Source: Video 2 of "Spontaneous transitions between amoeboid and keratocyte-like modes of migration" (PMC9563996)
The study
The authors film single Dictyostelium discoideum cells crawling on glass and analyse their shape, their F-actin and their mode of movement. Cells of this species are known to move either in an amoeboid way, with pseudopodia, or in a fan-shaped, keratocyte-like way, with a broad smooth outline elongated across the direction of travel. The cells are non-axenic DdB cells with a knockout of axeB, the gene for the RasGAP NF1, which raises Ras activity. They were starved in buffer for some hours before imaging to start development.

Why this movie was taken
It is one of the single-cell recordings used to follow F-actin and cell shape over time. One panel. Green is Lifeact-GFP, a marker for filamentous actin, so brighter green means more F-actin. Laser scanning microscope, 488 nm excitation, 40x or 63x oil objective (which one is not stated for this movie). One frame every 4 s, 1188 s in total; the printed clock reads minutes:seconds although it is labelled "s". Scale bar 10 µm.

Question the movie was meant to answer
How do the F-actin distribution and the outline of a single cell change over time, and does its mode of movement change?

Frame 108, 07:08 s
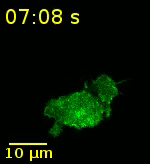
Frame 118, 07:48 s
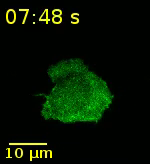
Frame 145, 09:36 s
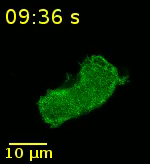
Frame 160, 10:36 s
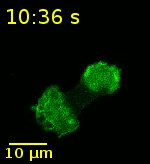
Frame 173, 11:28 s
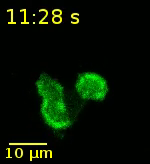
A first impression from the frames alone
One cell spontaneously leaves the amoeboid mode for about 11 minutes of broad F-actin wave state, then returns. Seen: ragged amoeboid protrusions for six minutes, then from about 06:28 a patch that keeps spreading, a broad smoother body by 08:08, brief travel of the whole cell at about 0.3 µm/s (16:40-17:08), and small competing patches again by 17:36. No stimulus is described in the background. Inference: with genotype and substrate fixed, the two modes look like alternative states of one cell, and loss of NF1 does not lock either. Genotype alone would not predict a return to amoeboid movement. Broadside, fan-like travel itself lasted only about 20 s, so this is mainly a switch in cortical actin state with a short fan-like episode.

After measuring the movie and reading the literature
A crawling amoeba switches mode and switches back
A single amoeba that moves with ragged protrusions becomes covered underneath by a broad sheet of actin for about 11 minutes, glides briefly like a fan, then returns to its first mode; this is the result that the source paper itself reports for this movie.

What cannot be tested comes first: no movie carries a Ras or PIP3 reporter, none shows a parental cell, and light exposure was not varied. Cause and the role of NF1 therefore stay open.

The observation is real, in one cell. For about six and a half minutes the cell is amoeboid, with small competing actin patches and thin spikes. A patch at its lower border then expands until it fills the cell. Footprint rises from about 106 to 270 µm², summed Lifeact more than sixfold, and the bright fraction from about a quarter to 0.8; all reverse at the end. With three of four thresholds the high state lasts 630-650 s, close to the stated 11 minutes; the lowest threshold gives an earlier onset.

A focus or illumination effect is unlikely. Dim cortex keeps its grey level while bright cortex rises about 1.7-fold, bright and dim cortex share frames, and edge gradients do not weaken. One index went the other way: Laplacian sharpness fell by half, which fits a more uniform interior. In Video 1 a fixed particle is 2-12% brighter during high intervals, too little to matter.

The high state is restless: the bright area twice divides into two lobes joined by a dim bridge and rejoins. Fan-like travel is one short run, 16:40-17:04, in which front and rear both advance by 6-8 µm across the long axis. The first reader's caution that this is mainly a cortical switch is right.

Switching repeats in 3 of 4 other movies: Video 1 in both directions, Video 3 on, Video 7 off. Video 6, a fan cell, stays on. A full excursion and return is seen in 2 of 5 cells. My measurement missed one amoeboid episode in Video 1 because neighbours were pooled.

That two modes are alternative states of one cell is supported, and is the authors' thesis. Figure 3 is this movie, with its wave-area trace and kymographs. The text describes an unstable wave that decays to amoeboid, and the Methods count 48 switches in 94 recordings. Figures 1, 2, 4, S3, S4 and S5 agree. Earlier single-cell switches are cited, and PMC8666840 describes Dictyostelium cells switching modes.

What remains is the half-minute glide at the start of collapse: one event, already displayed in Figure 3D. The finding scores low because the paper exists to report it.

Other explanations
1. Focus drift or illumination change. For: one optical section; the Laplacian index falls; in Video 1 a fixed particle is on average 2-12% brighter in on than in off intervals (37-41 against 41-42 grey levels). Against: bright cortex rises about 1.7-fold in the main movie, far more than such a drift; edge gradient does not fall; bright and dim cortex coexist in one frame. About 2%.
2. Only flattening into the section, with no change in cortical F-actin. For: footprint grows about 2.5-fold, and the paper describes fan-shaped cells as flattened. Against: dim bridges lie in the section yet keep the amoeboid level. Contributes to area; as sole cause about 3%.
3. Contact with another cell, or two cells. For: two lobes, twice. Against: no second cell enters, the bridge persists, lobes rejoin. About 1%.
4. Unreported stimulus. For: invisible in pixels; a light effect of imaging is not excluded. Against: none in Methods; 48 spontaneous switches in 94 recordings. About 3%.

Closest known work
PMC9563996 (opened): same movie, same claim, quantified and modelled. Nothing of substance is left as new. It cites occasional single-cell switches in Cao 2019 and Fujimoto 2022, and periodic wave growth in axenic cells in Gerisch 2011 and 2012 as incomplete transitions.
PMC8666840 (passages opened): nearest independent paper; Dictyostelium cells that move and switch between fan-shaped, oscillatory and amoeboid modes, with actin waves linked to mode; it measures traction forces and followed cells up to about 10 min.
PMC6799977 (passages opened): reaction-diffusion and mechanics model of transitions between modes; not NF1-null cells.
PMC8727941 (abstract opening only): gmfA-null cells with a keratocyte-like fan shape.

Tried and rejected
First segmentation masked part of the cell and gave footprints that were too small; replaced in a check. The background box in a check overlapped protrusions; not used. A search for a fixed particle in the main movie landed on a place the cell itself crosses; not used. In Video 1 my bright fraction pools neighbouring cells: it calls frames 131-433 one high interval and misses the amoeboid episode near 1512 s that Figure 2 marks and that is visible at frame 378. Footprint areas in Videos 1 and 3 include neighbours; the scale in Video 6 is unreliable. Retraction of one side as the sole cause of the 16:40-17:04 displacement is rejected by edge positions. Two separate cells is rejected.

